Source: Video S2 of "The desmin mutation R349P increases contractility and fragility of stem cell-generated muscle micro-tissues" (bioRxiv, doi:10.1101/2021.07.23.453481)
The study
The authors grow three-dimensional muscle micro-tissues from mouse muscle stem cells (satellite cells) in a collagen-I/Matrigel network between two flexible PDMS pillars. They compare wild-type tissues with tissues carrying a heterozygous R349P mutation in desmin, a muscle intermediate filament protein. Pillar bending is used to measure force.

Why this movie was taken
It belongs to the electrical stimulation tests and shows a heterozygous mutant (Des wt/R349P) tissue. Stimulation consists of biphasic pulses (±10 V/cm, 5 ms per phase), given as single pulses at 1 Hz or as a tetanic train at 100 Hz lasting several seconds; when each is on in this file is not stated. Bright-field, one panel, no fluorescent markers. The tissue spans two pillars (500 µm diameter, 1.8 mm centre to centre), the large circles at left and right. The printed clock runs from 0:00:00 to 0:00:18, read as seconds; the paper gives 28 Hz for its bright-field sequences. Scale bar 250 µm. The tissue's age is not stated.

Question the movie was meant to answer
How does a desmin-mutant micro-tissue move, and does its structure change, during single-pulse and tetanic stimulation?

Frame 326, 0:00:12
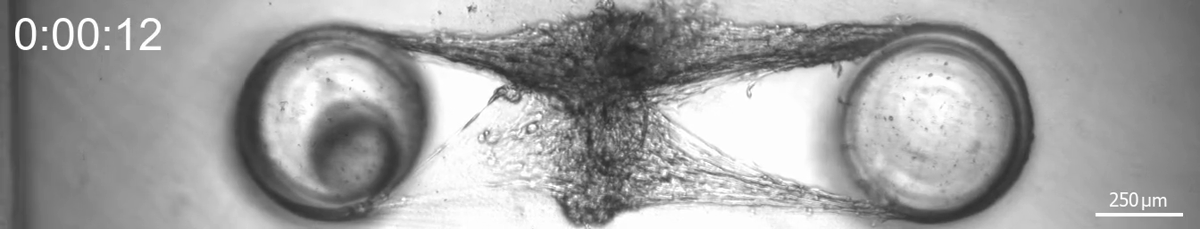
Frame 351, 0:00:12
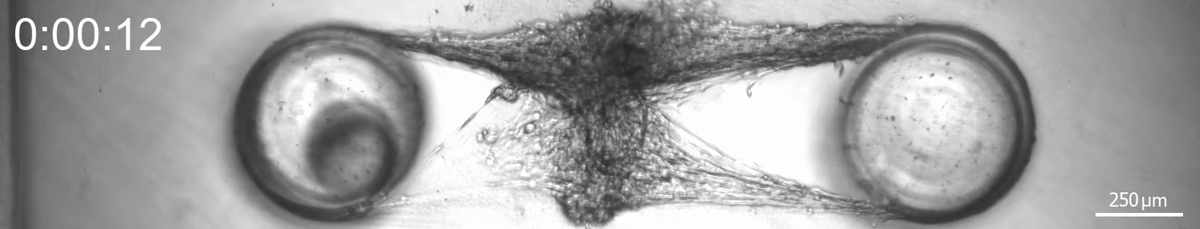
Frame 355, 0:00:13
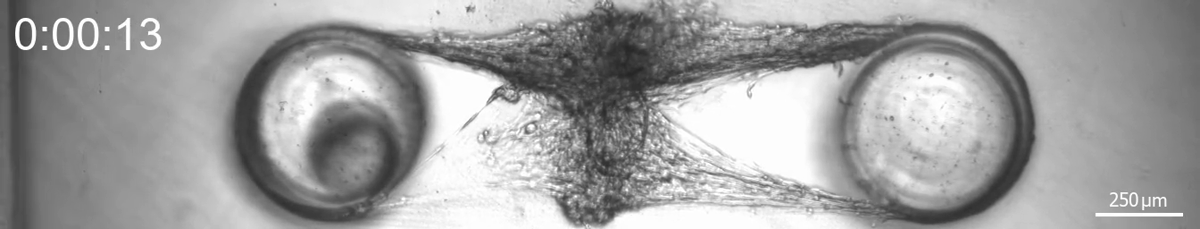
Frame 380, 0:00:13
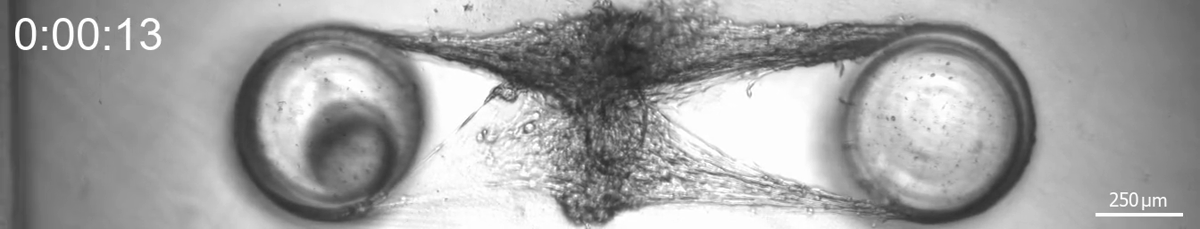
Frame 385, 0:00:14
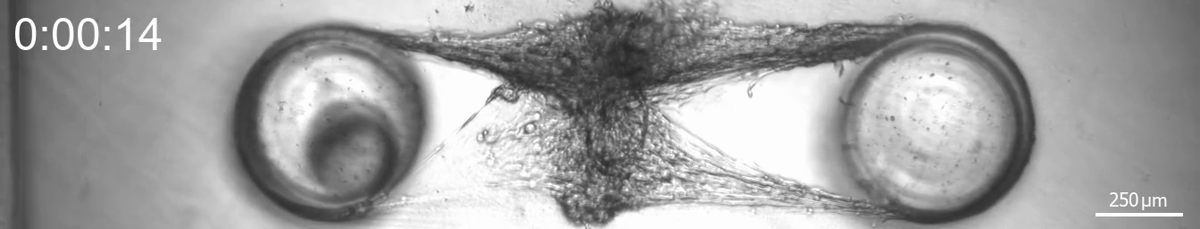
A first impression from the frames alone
Resting tension is higher after the tetanus although one segment has become longer. Seen: after release the pillars rest about 23 µm (left) and 17 µm (right) inward of their start, and still about 14 and 11 µm at the end, while the end of the left arm is longer. Inference: passive lengthening alone should lower resting pull and let the pillars move out. The core between the left-hand cells and the right pillar must therefore be shorter and still pulling. Candidates are leftover cross-bridge activity, calcium leaking into overloaded myotubes, stiffened titin-like elements, or matrix compacted and locked at a shorter length. The decay over seconds with brisk twitches on top suggests a slow process separate from normal relaxation.

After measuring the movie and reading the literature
Mutant muscle rests tighter after a tetanus
In one desmin-mutant muscle tissue, seconds of tetanic stimulation left the tissue pulling harder on its pillars at rest than before, because its middle stayed shortened by more than its left arm had lengthened; the paper's own force plot already shows the raised resting force.

No test that would separate active tone from passive locking could be run: no calcium signal, myosin inhibitor, passive stretch or longer follow-up exists in these files. What follows is a confirmed movement with an untested cause, in one tissue.

After the tetanus the pillars of this desmin-mutant tissue do not return. At frame 322 they rest 22-24 µm (left) and 17-19 µm (right) inward of their start, and 15 and 11-12 µm at the end. All seven baselines after the train are raised, from 43.5 down to 29 µm in total. The background is still and right-pillar focus equal, so this is not drift. At matched times the mutant keeps 22-20% of its tetanic shortening and the single wild-type tissue 6-3%, though the wild-type train was shorter. Video S3 tears and cannot serve as a second mutant.

The reader's inference that the middle must be shorter is borne out. Between rest frames 80 and 490 the left arm gained 22-34 µm and the tissue from its end to the right arm lost 56-68 µm. Twitches stretch the arm so little that the raised tension explains at most 2 px of its gain; the rest looks like yield or creep. In the seconds after release the middle re-lengthens and the arm barely changes.

That the middle is 'still pulling' is right in the sense that resting force is higher. Whether cells hold it actively is open. Evoked twitches double while the baseline falls, which suits incomplete relaxation of myotubes. Three results weaken that: spontaneous motion does not recover in step, passive re-lengthening could also restore twitches, and wild-type twitches weaken without much raised baseline. I give incomplete relaxation about 55% for the decaying part. Passive repacking is the main rival, supported by the 5-min level in Fig. 5A. Individual twitches are not clearly slower: half-relaxation is no longer, the last tenth slightly longer.

The raised baseline is already in the source paper. The mutant trace of Fig. 5A is almost certainly this movie: resting force goes from about 48 to 90 µN, and is about 66 µN five minutes later. The text says only that the remaining tissue 'showed no loss of static force'. Raised resting force after tetanic or eccentric activity is also known in adult muscle (PMC4393149, PMC10511694). Only the exchange of length between middle and arm was not found in the paper. It rests on one tissue and says nothing yet about desmin.

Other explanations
Passive locking or viscoelastic recoil alone: fits slow re-lengthening, the 5-min remainder and, through length, recovering twitches. Not excluded; about 28%.

Pillar creep: wild-type pillars bent 30 px in total returned to 3% within 3.5 s, and here 28 px twitch bends return to 0.3-0.4 px within 1 s. The mutant bend was larger and longer and bare pillars were not tested, so this is indirect; about 4%.

Stage or focus drift: background fixed, pillars move oppositely, sharpness equal. Under 1%.

Summed slow twitches: t50 1.3-2.4 frames after against 1.9-2.7 before; t80 3.0-4.9 against 3.6-4.5. Against my reading, t90 is a little longer after (5.7-6.4 against 5.0-5.9 frames; 9.9 for the first, inflated by the falling baseline), at 28 Hz. Cannot make an offset present before each pulse and falling through the series; about 5%.

Tissue sliding up the pillar: untested in one focal plane; would not by itself shorten the middle; about 4%.

Titin-like stiffening of the stretched arm: untested; cannot alone hold the middle short; about 2%.

Ongoing spontaneous contractions as tone: motion is lower, not higher, after the train; about 2%.

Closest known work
Nearest: the source preprint 10.1101/2021.07.23.453481 (opened), Fig. 5A: same tissue, same raised baseline. Left as new: only the measurement of which segment shortened and which lengthened, in one tissue.

PMC4393149 (passages opened): KATP-deficient mouse FDB muscle fibres; cites and explains raised unstimulated force in fatigue by calcium entry between contractions, reduced by verapamil. Same: resting force rises after tetanic activity. Differs: many tetani, adult fibres, channel defect, no local lengths.

PMC10511694 (passages opened): 200 eccentric contractions raise passive torque while active torque falls, attributed to titin stiffness. Differs: imposed lengthening, whole rat muscle.

PMC6656739 (passages opened): R349P fibre bundles stiffer, breaking earlier on slow stretch. Same mutation; no after-tetanus baseline in the passages read.

PMC5431221, PMC7432536, PMC9126583: abstract openings only, not opened.

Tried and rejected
Phase correlation locked wrongly on the right pillar, replaced by template matching. TV-L1 flow failed its pre-tetanus control. Chained patch tracking had large forward-backward errors. Core matches during the tetanus are as weak as c 0.3 and are not used. My first report compared 18% in the mutant with 3% in wild type at unequal times; replaced by matched times. It also said spontaneous motion returns along with the twitches; the matched windows do not show that and the claim is withdrawn. Searches for a raised baseline after tetanus in engineered muscle found no closer paper.

